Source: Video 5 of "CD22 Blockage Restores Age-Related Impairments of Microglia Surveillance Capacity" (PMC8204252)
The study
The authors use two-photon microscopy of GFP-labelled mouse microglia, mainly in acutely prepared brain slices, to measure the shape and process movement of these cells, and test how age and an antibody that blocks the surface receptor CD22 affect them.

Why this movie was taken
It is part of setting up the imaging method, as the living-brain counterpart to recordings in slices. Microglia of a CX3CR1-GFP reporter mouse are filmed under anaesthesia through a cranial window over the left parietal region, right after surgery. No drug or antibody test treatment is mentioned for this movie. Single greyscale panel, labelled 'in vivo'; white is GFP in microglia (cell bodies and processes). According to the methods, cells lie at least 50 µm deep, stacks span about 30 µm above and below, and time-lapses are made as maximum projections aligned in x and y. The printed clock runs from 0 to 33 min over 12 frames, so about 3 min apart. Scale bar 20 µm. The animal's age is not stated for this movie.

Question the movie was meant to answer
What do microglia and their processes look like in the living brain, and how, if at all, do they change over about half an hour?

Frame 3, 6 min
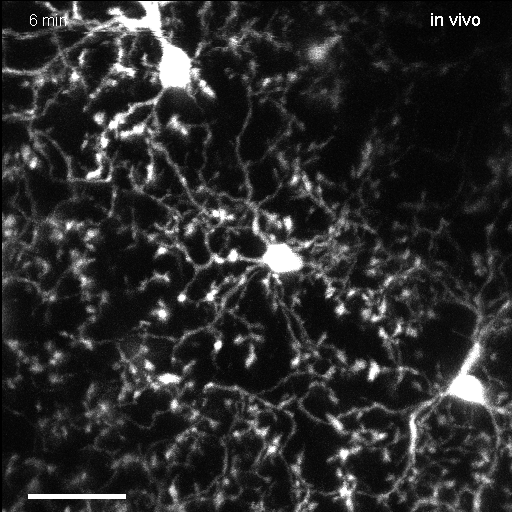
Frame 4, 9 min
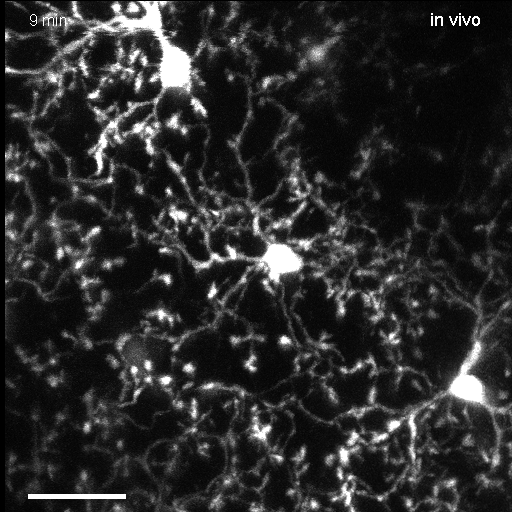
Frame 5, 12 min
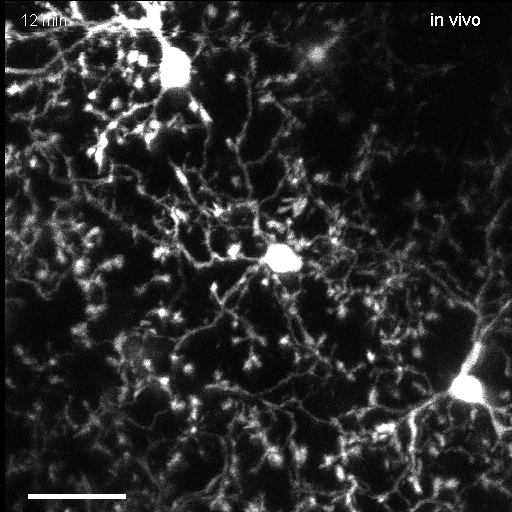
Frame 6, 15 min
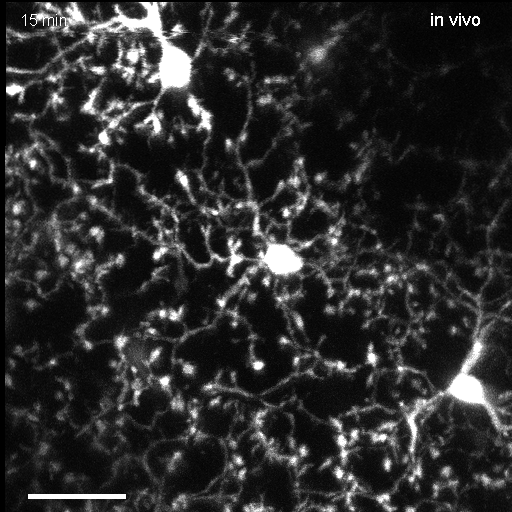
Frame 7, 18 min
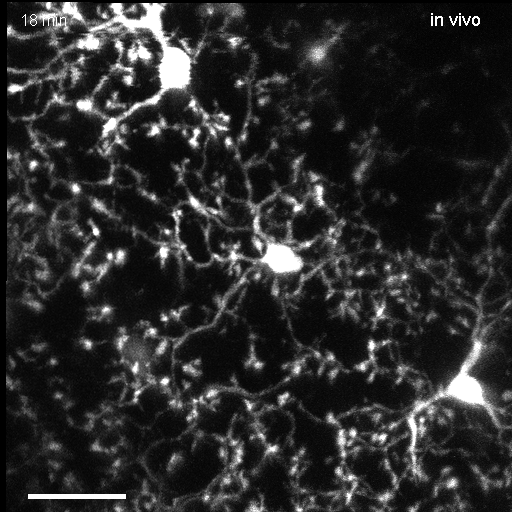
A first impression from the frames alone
A thick, bright swelling may travel outward along an existing slender process of the upper cell. Frames: at 0-3 min a thin process already lies here. A short bright thickening sits beside the soma at 6-9 min and lies a little farther out at 12-15 min. It becomes tufts at 18 min and a thick segment mid-process at 21-24 min. By 30-33 min it is a hooked club near the far end. By eye its centre of brightness moves outward roughly 15 µm in about 25 min, well under 1 µm/min. The notes describe these stages as separate events (club, tuft, lone segment, joined segment, emptied shaft), but in sequence they look like one mass moving along a pre-existing track. Inference: cytoplasm, organelles or phagocytosed cargo could be passed along a standing branch, so that a tip is filled without new outgrowth. The move is not smooth: between 18 and 21 min the bright part seems to jump, so successive local swellings or a depth change could mimic it.

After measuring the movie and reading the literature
Bright swelling is probably a new branch
What looked like a lump of material travelling along a standing branch of a brain immune cell ends up on a second branch beside it, most simply explained by ordinary branch growth, while the far part of the old branch stays thin.

Microglia constantly push out and withdraw fine processes. The first reader proposed something different: one thick mass passing along a standing process and filling its tip without new growth. This rests on one event in one cell, and no other in vivo movie exists.

What could not be tested comes first. Without depth stacks, faster sampling or organelle labels, neither the growth of a branch nor the movement of cargo can be watched directly.

The outward march of brightness is real and is not drift. Along the path finally taken, the centre of brightness shifts about 8.5 µm between 9 and 30 min.

The far half of the journey is not on the old process. From 21 min the bright segment lies some 2-2.5 µm beside it. Two separate peaks are resolved in 19 of 20 tests across four row bands and five frames, and the far part of the old shaft stays thin in 12 of 12 frames. A synthetic packet placed on that shaft was clearly detected, so the negative result counts.

Nor is there one mass. At 18 min the front opens into a fan of fingers, and by 21 min bright patches sit at once near the soma, on a side branch and on the second branch. Total bright signal rises more than tenfold from 6 to 27 min, though the display clips.

One measurement favours the first reader. The near half, about 7 µm, does brighten at 9-15 min on the line of the pre-existing stem. Thickening, regrowth or passage of material could each give this; the stem had been bright at 0 min and had faded by 6 min.

The best explanation is ordinary outgrowth from a branch point, about 75%. If the second branch grew from the fan between 18 and 21 min, it needed about 2-2.4 µm/min, close to a published basal tip speed of 2.38 µm/min. A process entering the projection from another depth is the main rival, about 20%; it would also rule out transport along the old far shaft.

Within the second branch, brightness shifts towards the tip between 24 and 33 min, which retraction or turning could mimic.

Other movies do not settle the matter. No travelling swelling was noticed in four slice movies, but automated tracking found excess directed spots in three slice recordings that were not individually inspected. New bright patches are common in this field (35).

The paper shows this field as one still and plots motility and area. Continual extension, retraction and bulbous tips are well described. Organelle movement into branches is known from labelled zebrafish microglia. I score this as already known behaviour.

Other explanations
A. One mass carried the whole way along the standing branch without outgrowth (about 3%). For: outward order of bright sites; proximal stem brightens at 9-15 min. Against: distal old shaft unchanged in 12 of 12 frames with a working control; several bright sites coexist.
A2. Material moves along the proximal pre-existing stem and then supplies new branches (included in the growth reading; not separable from thickening or regrowth of the stem). For: a check. Against: stem brightness had receded and vanished by 6 min before returning; no label for cargo.
B. A process at another depth, or one swinging sideways, enters the maximum projection (about 20%). For: 60-µm projection; off-line club at 6 min; detached look at 21-24 min. Against: continuous with the branch point from 27 min; ground was dark before. It too would refute transport along the old distal branch.
C. Flow of filling inside the NEW branch at 24-33 min. For: bright centre moves to the tip and the proximal part dims; signal beyond it falls from 98 to 33-45, though a separate spot near (183,216) contributes. Against: tip retraction or turning looks the same. Compatible with the best explanation.
D. Drift, bleaching or display artefact (about 2%). Against: checks.

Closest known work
Nearest: PMC4634193 (opened, passages), basal microglial tip speed 2.38 µm/min in hippocampal slices. Same: outgrowth rate. Differs: slice; no new branch beside an old one in the passages read.
PMC5783715 (opened, passages): continual extension and retraction in slice and in vivo; same behaviour as a population measure.
PMC7982483 (opened, passages): review of extension, retraction, filopodia and bulbous tips; same kind of structure, no such sequence.
PMC6513965 (opened, passages): in vivo microglia; damage-directed speeds about 1.6-2.6 µm/min; different stimulus.
PMC9674339 (opened, passages): zebrafish; centrosome and Rab5 endosomes move into phagocytic branches, lysosomes stay mostly in the soma. Nearest to the cargo idea, but organelles were labelled there.
PMC12599960 (opened, passages): mRNA localisation to microglial processes; different phenomenon.
PMC3026789 (opened, passages): retinal microglial process velocity; background.
Left as new: nothing established; only the single-branch flow in novel_case.

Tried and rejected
Blob tracking: in vivo 4 directed tracks versus 2.25 shuffled (max 6), no excess; Video 4 11 vs 0.8, Video 9 2 vs 0.05, Video 7 baseline 4 vs 0.95, Video 7 cytochalasin B 3 vs 0.85. The slice excesses go against calling movement of bright spots absent there, but nearest-neighbour linking is not specific to swellings on a branch. One in vivo track was the terminal part of this event (21-33 min, 4.8 µm at 0.253 µm/px).
Whether new patches start on visible shafts: 0 of 35 in vivo, but patches were selected on formerly dark ground and thin shafts mostly fall below the cutoff, so the test is insensitive and not used.
New patches per interval: in vivo 3.9, Video 4 0.4, Video 9 0, Video 7 baseline 1.4 and cytochalasin B 0, Video 8 baseline 0 (two intervals) and ATP 2.4; movie-relative thresholds, so in vivo versus slice is not compared.
Neighbouring branches of the same cell, by eye: thick segments form, split and shorten, no clean travelling packet. Literature searches for moving swellings in microglial branches gave no direct match.

